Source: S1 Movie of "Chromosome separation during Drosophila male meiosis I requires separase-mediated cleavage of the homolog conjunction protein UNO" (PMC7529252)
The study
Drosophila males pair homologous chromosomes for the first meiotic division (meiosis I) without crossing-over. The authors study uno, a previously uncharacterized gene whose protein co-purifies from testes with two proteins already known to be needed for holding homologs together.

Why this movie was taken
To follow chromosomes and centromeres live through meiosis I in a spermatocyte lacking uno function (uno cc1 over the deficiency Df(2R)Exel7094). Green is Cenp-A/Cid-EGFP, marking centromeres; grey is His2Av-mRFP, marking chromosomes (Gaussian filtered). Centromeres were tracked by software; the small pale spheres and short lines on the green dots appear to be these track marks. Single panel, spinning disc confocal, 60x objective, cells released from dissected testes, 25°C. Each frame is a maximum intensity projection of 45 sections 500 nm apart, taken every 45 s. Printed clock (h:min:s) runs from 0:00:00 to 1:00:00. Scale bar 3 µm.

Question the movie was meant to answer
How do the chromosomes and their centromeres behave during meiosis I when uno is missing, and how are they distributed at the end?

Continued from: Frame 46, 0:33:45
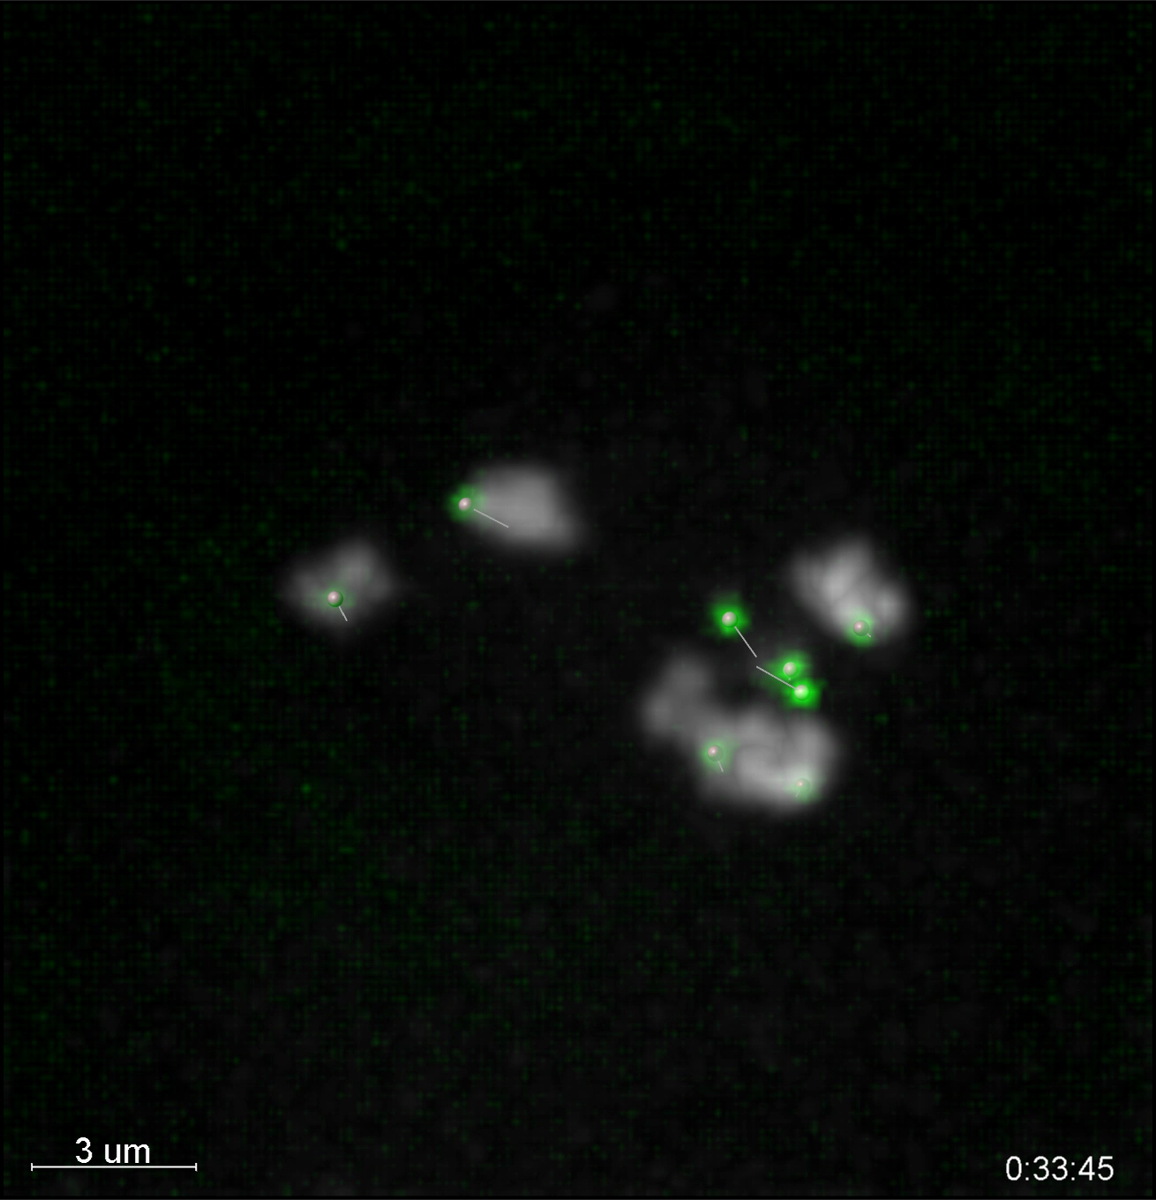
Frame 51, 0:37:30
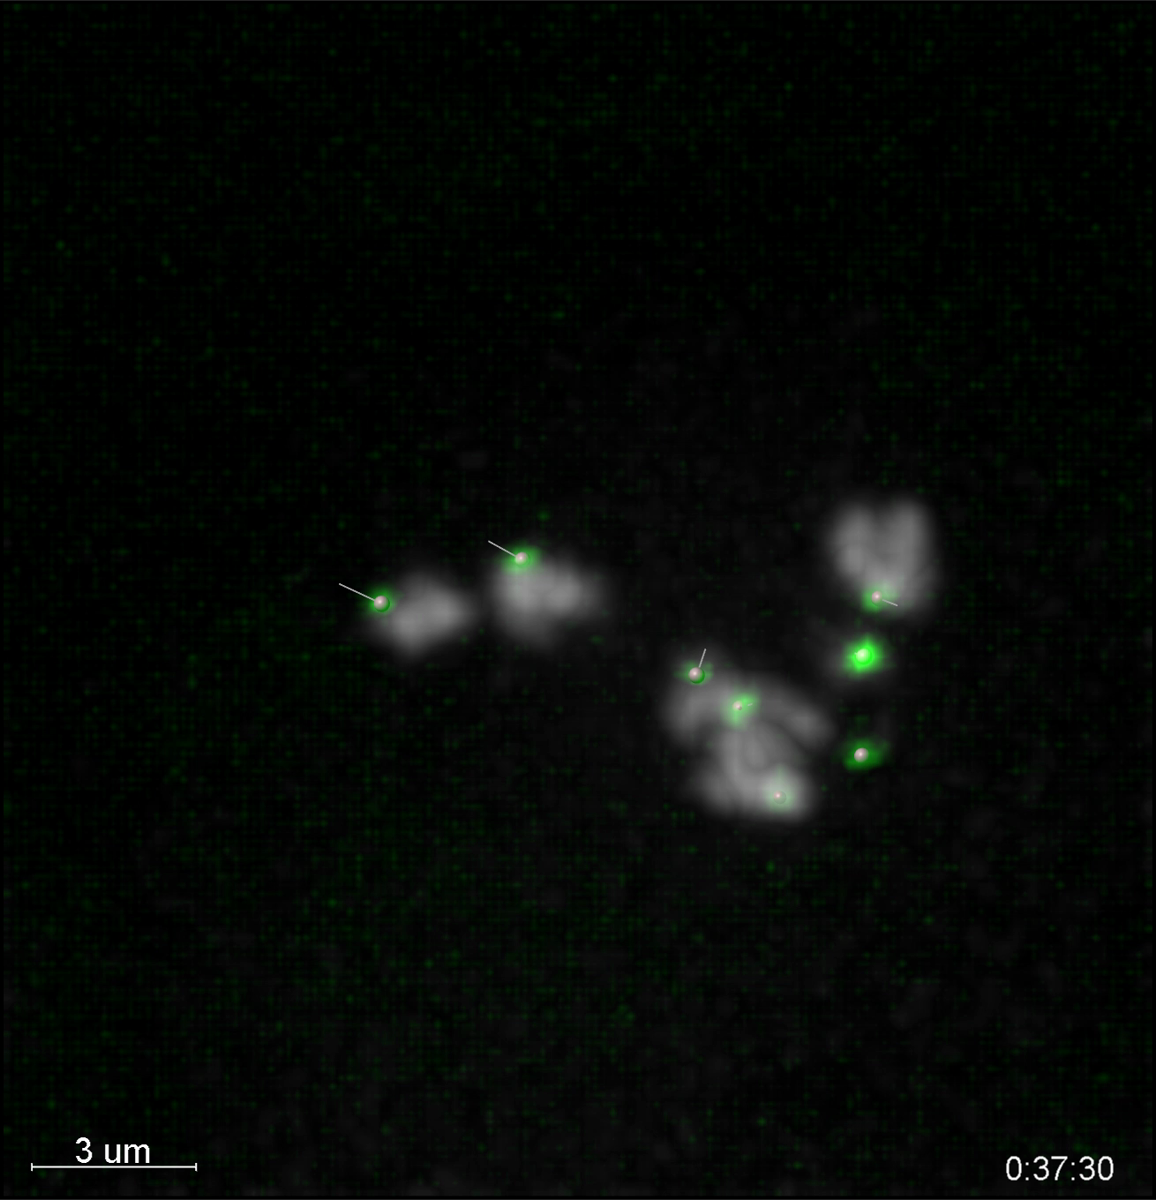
The chromosomes keep their unequal two-and-six distribution but make smaller moves, so attachments may be becoming steadier. No centromere moves more than about 1 µm in 45 s, compared with excursions of 4 to 5 µm earlier. In mnm mutants, which also lack homolog linkage, the jumps of single chromosomes likewise die down after about 25 minutes (PMC5957430). Anaphase has not begun: the presumed X and the upper autosome shift inward about 1 to 1.5 µm, closing the gap to the lower cluster. That reverses the widening I noted before. Both still keep their Cid signals on the outer side, as expected under pull toward the same pole.

The presumed fourths part further: one moves onto the lower cluster's near edge by 0:36:00, the other beyond its far side. In that cluster, the V-shaped autosome arches around its centromere, while the lower autosome's centromere lies at the opposite end. This resembles a bivalent, but their earlier clean separations favour contact.

The right-hand autosome opens into a V with its centromere at the apex, as expected for a two-armed chromosome pulled by its centromere, with the presumed Y's bright Cid signal just beside it. Eight signals persist, so sister centromeres probably remain joined.

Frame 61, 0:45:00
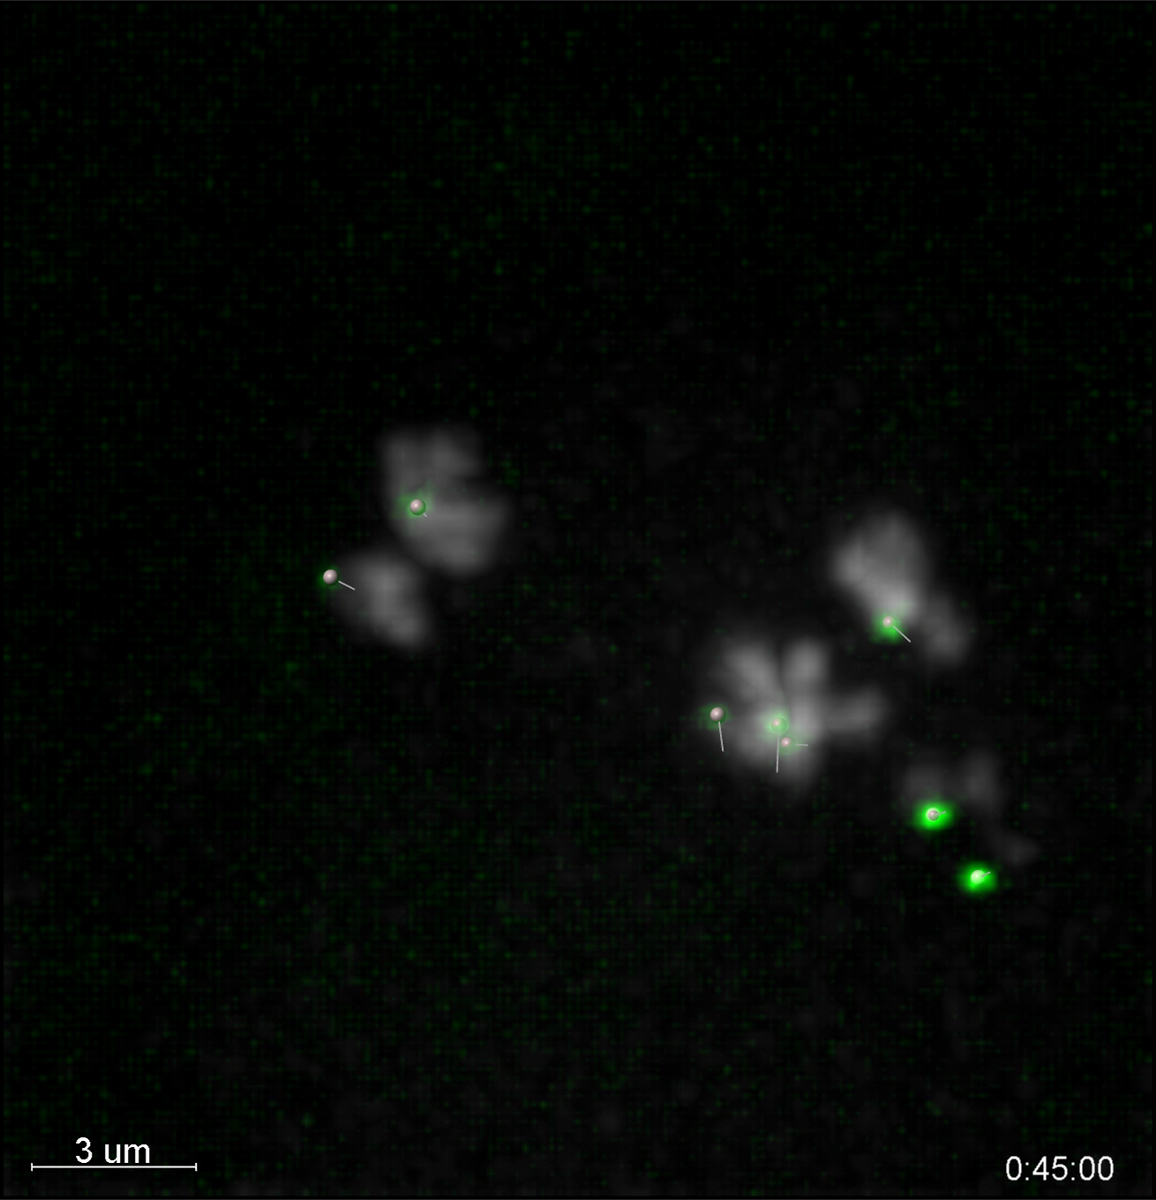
The cell is probably entering anaphase I, but it is dividing two chromosomes from six rather than homolog from homolog. The presumed X and the autosome beside it first come into contact by 0:39:00, then hold together loosely and move outward, so the chromatin gap to the lower cluster widens from about 1 to over 3 µm. On the opposite side the two outermost, chromatin-poor centromeres, probably the Y and a fourth, travel about 3 µm further out, almost in parallel.

Chromosome arms stand out separately. From about 0:42:00 the upper left autosome shows about four blunt arms around one Cid signal, as expected for two sister chromatids with two arms each, joined at the centromere. This does not time anaphase, because in fly spermatocytes cohesion along sister arms is almost gone well before meiosis I (PMC9359577). The steady widening between the groups, about 3 µm in under 7 minutes, is the better sign, though earlier splits reversed.

In the lower cluster, the two autosomal centromeres keep apart until 0:43:30, then nearly meet by 0:45:00, with arms radiating from them. This further weakens the bivalent-like reading: both are probably pulled toward one pole. Eight signals persist, so sister centromeres remain together.

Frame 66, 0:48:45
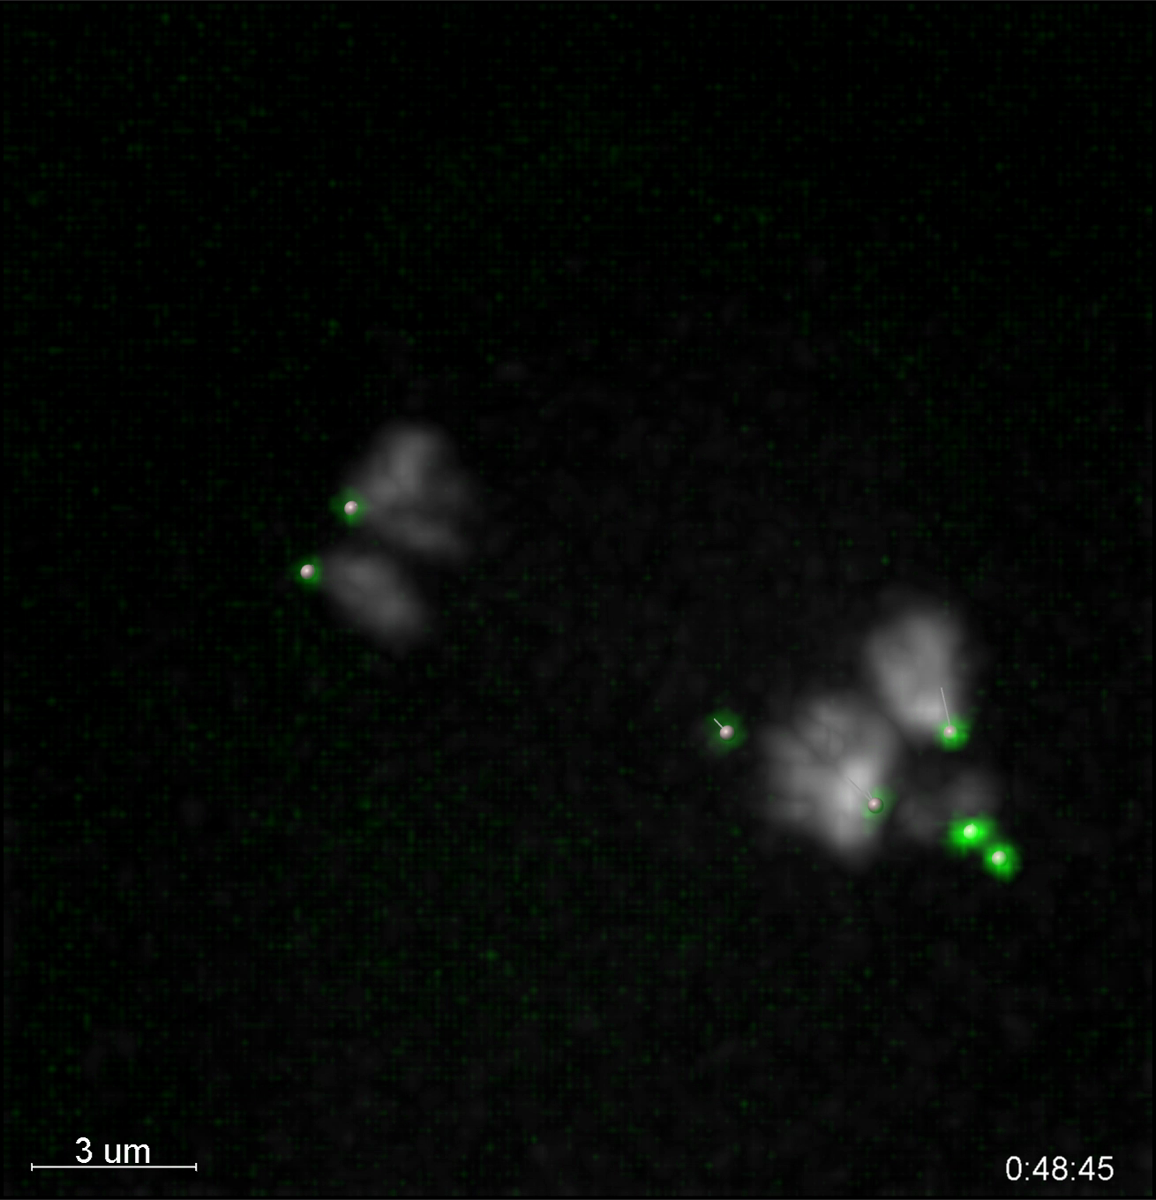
The cell is now clearly in anaphase I, because the separation persists where earlier splits reversed. The presumed X and the left autosome bring their centromeres to the outer edge, the autosome's moving about 1.2 µm, with arms trailing as fans. Opposite, three autosomes move about 2 µm the other way, their centromeres also outermost, behind the presumed Y and one fourth. The autosomal centromeres go from about 8 to 11 µm apart, with most left-hand movement finished by 0:47:15.

The other presumed fourth chromosome does not join in. Its Cid signal stays nearly in place while the cluster leaves it behind, so my two-from-six division becomes two and five with a laggard between. It may lack a stable attachment or be pulled both ways. Some single chromosomes in mnm mutants stay near the equator like this (PMC5957430).

The four autosomes lie one and three, so at least one autosomal pair has gone together to one side. The X and Y lie on opposite sides, but after moving independently, which is chance rather than proper disjunction. Two autosomal Cid signals merge by 0:48:45, leaving seven visible; with no extra ones, sister centromeres probably remain joined.

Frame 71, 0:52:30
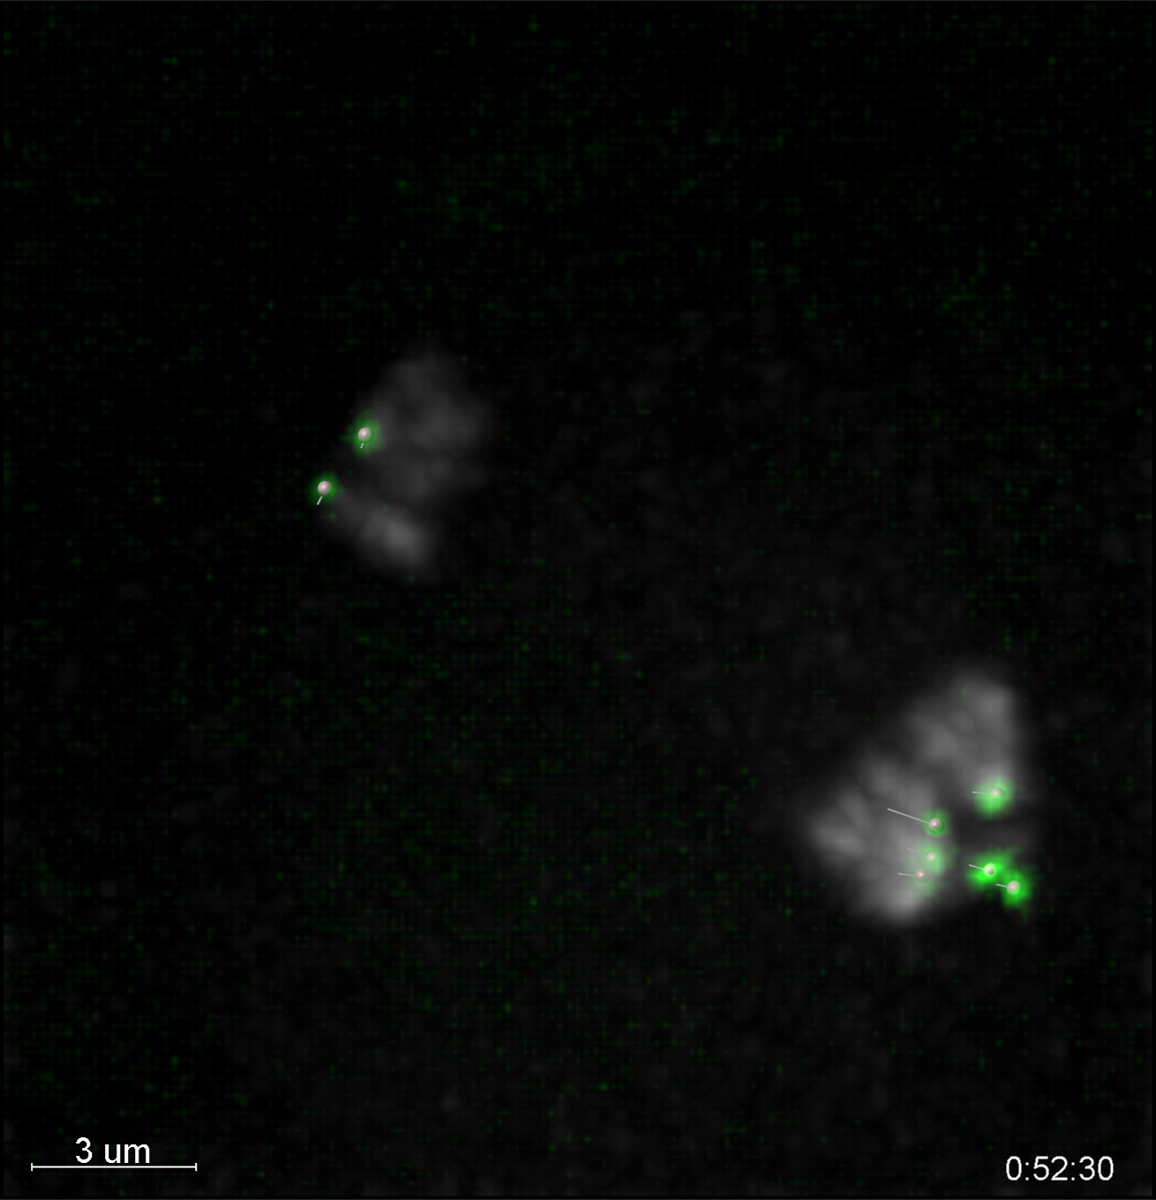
The unequal anaphase I is completing, and the lagging presumed fourth chromosome now reaches the pole that receives most of the set. Its Cid signal moves about 1.4 µm toward the cluster by 0:49:30, then roughly 0.6 to 0.9 µm per 45 s across the autosomal chromatin, ending about 4 µm away among the other centromeres. This sustained travel fits late but effective attachment to one pole. In mnm mutants, equatorial single chromosomes whose Cid signal stays unsplit are likewise carried slowly to one pole (PMC5957430). The two-and-five split with a laggard was temporary; the distribution returns to two and six.

The groups also separate further, with autosomal centromeres going from about 11 to 13 µm apart, probably through spindle elongation. Their arms trail as fans and the right-hand masses merge.

The two merged autosomal Cid signals resolve again by 0:51:00. Eight signals mean sister centromeres still appear joined. If the assignments hold, both fourths and three of the four autosomes go to one pole: nondisjunction of the fourths and of one autosomal pair, as expected for unlinked homologs. The X and Y part, apparently by chance.

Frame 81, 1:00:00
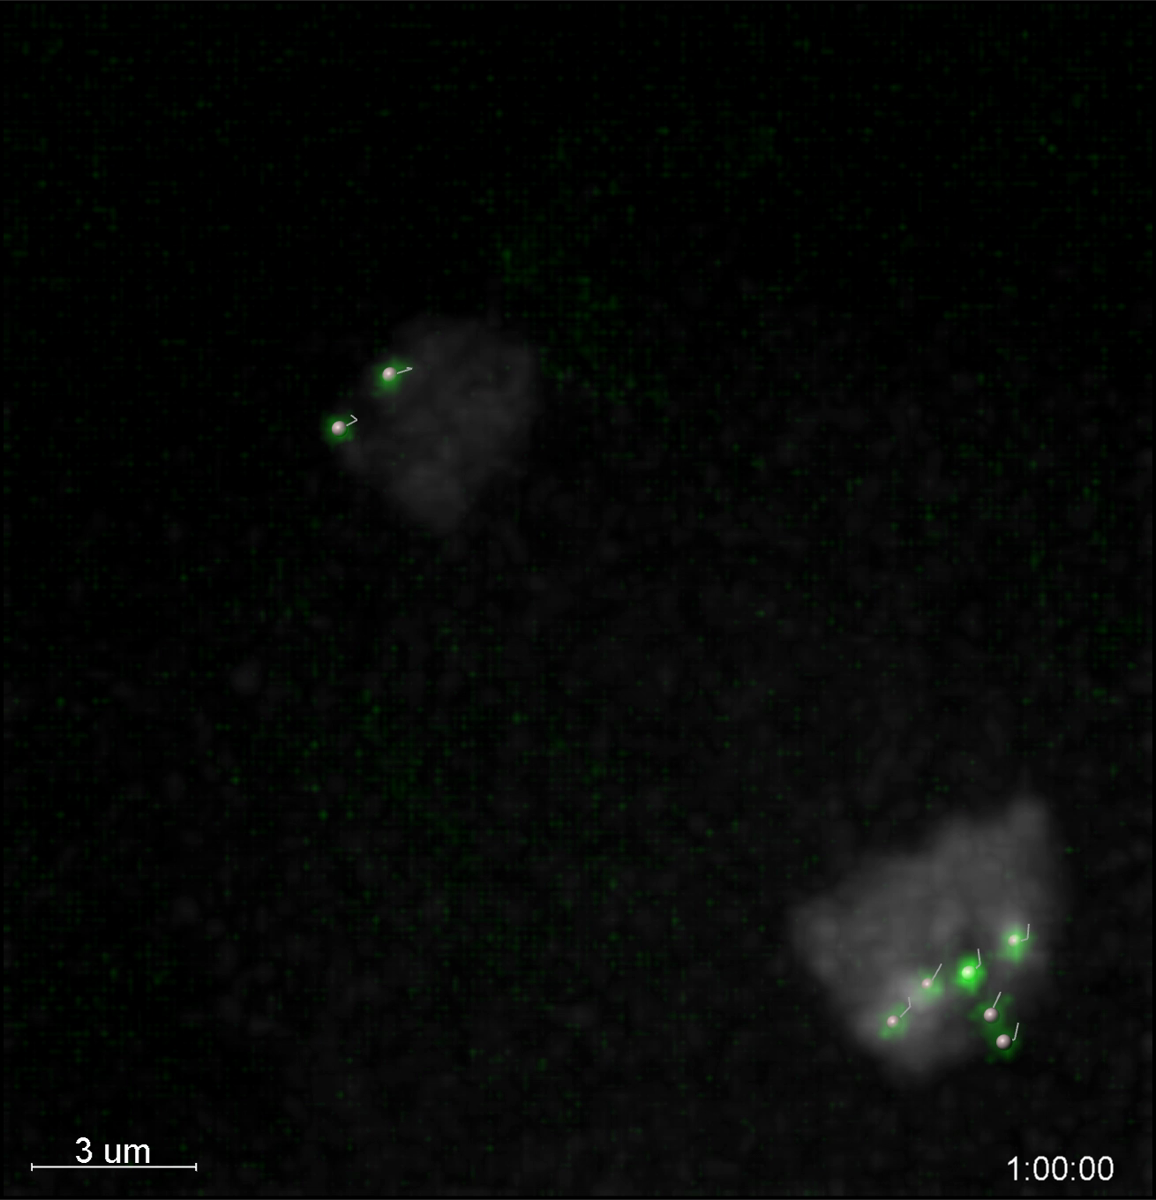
The cell is now in telophase I and has divided its eight centromeres two to six, where normal disjunction would give four to four. Chromosome arms lose their fan-like outlines by about 0:56:15, and each group blends into one dimmer, smoother mass, probably through decondensation, though bleaching may add to the fading. The groups move from about 13 to 15 µm apart and their axis tilts, while the Cid signals stay on the poleward faces. Further spindle elongation would explain this. The former laggard stays with the larger group.

The final count does not depend on my chromosome assignments: with only two centromeres at one pole, at least two of the four homolog pairs failed to part. If the assignments hold, the small group is one autosome and the X, so the fourths and one autosomal pair are the two that failed, while X and Y and the other autosomal pair separated. Eight signals, never more, suggest sister centromeres stayed joined throughout. The defect therefore fits lost homolog linkage: no stable paired alignment, repeated recapture of single chromosomes, then independent segregation. Cytokinesis is not visible, but both daughters would be aneuploid.

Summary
This primary spermatocyte enters meiosis I with eight separate Cid-marked centromeres, one for each replicated chromosome. Normally a protein linkage replaces crossovers: it lets spindle pull on both homologs build tension, align the pair and then part it at anaphase I. Here no stable pair forms. From about 0:02 to 0:05:15, free His2Av leaves the nuclear region, chromosomes condense and centromeres begin to lead them; the first large jumps, probably microtubule capture, come around 0:06. For roughly the next 28 minutes single chromosomes move, change sides and touch briefly. An apparent split at 0:14:15–0:15:45 reverses, and by 0:23:15 four autosomes and a smaller body, probably the X, lie apart. From about 0:31:30 they settle into two and six, with no move over about 1 µm per 45 s after 0:34:30. Anaphase I probably starts near 0:45 and is clear by 0:48:45. A lagging presumed fourth chromosome joins the larger group by 0:52:30. At 1:00:00 both groups are in telophase I, their chromatin dim and smooth, probably from decondensation.

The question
The movie answers this clearly for this cell. Without uno, chromosomes behave as separate univalents: their centromeres are pulled repeatedly and individually, without stable paired alignment (0:15:45, 0:23:15, 0:33:45). Anaphase I still occurs and leaves two centromeres at one pole and six at the other (1:00:00), where the paper's S5 movie of a cell with paired homologs shows four and four. At least two homolog pairs therefore failed to part. Probable identities go further: the X is the small body with its centromere clear of its chromatin, and the Y has the brightest Cid and little His2Av (features from PMC5957430). Then one autosome and the X oppose three autosomes, the Y and both fourths, so the fourths and one autosomal pair failed to part. Sister centromeres apparently stay joined, since no more than eight signals appear. The movie cannot tell whether pairing was never established or was lost before 0:00:00, nor which autosomes are homologs, and one cell cannot prove random segregation.

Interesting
1. Centromere excursions fall from 4–5 µm to under about 1 µm per 45 s by 0:34:30, before anaphase. The same damping occurs in mnm mutants after about 25 minutes (PMC5957430), so kinetochore attachments may stabilise without opposed tension between homologs. The damping is clear but its cause is a guess. Imaging tubulin and Aurora B activity, with and without Aurora B inhibition, would test it.

2. Anaphase proceeds although unpaired chromosomes never align, roughly 43 minutes after the envelope opens. In the paper's S4 movie, of a cell with normal uno, it comes after about 30–33 minutes. Exit is also late in mnm mutants, and mad2 loss speeds normal anaphase onset by about 10 minutes (PMC5957430), so the spindle checkpoint may delay division without blocking it. The delay is likely but rests on single cells. Compare uno mad2 double mutants, and follow Mad2 or BubR1 at kinetochores.

3. One fourth chromosome stays behind as the groups part (about 0:46–0:49), then crosses to the larger group with its Cid signal unsplit. Its kinetochore may hold microtubules from both poles until one side wins, as proposed for similar chromosomes in mnm mutants (PMC5957430). The movement is clear, the attachment a guess. Imaging tubulin with Cid and cutting one microtubule bundle by laser would test it.

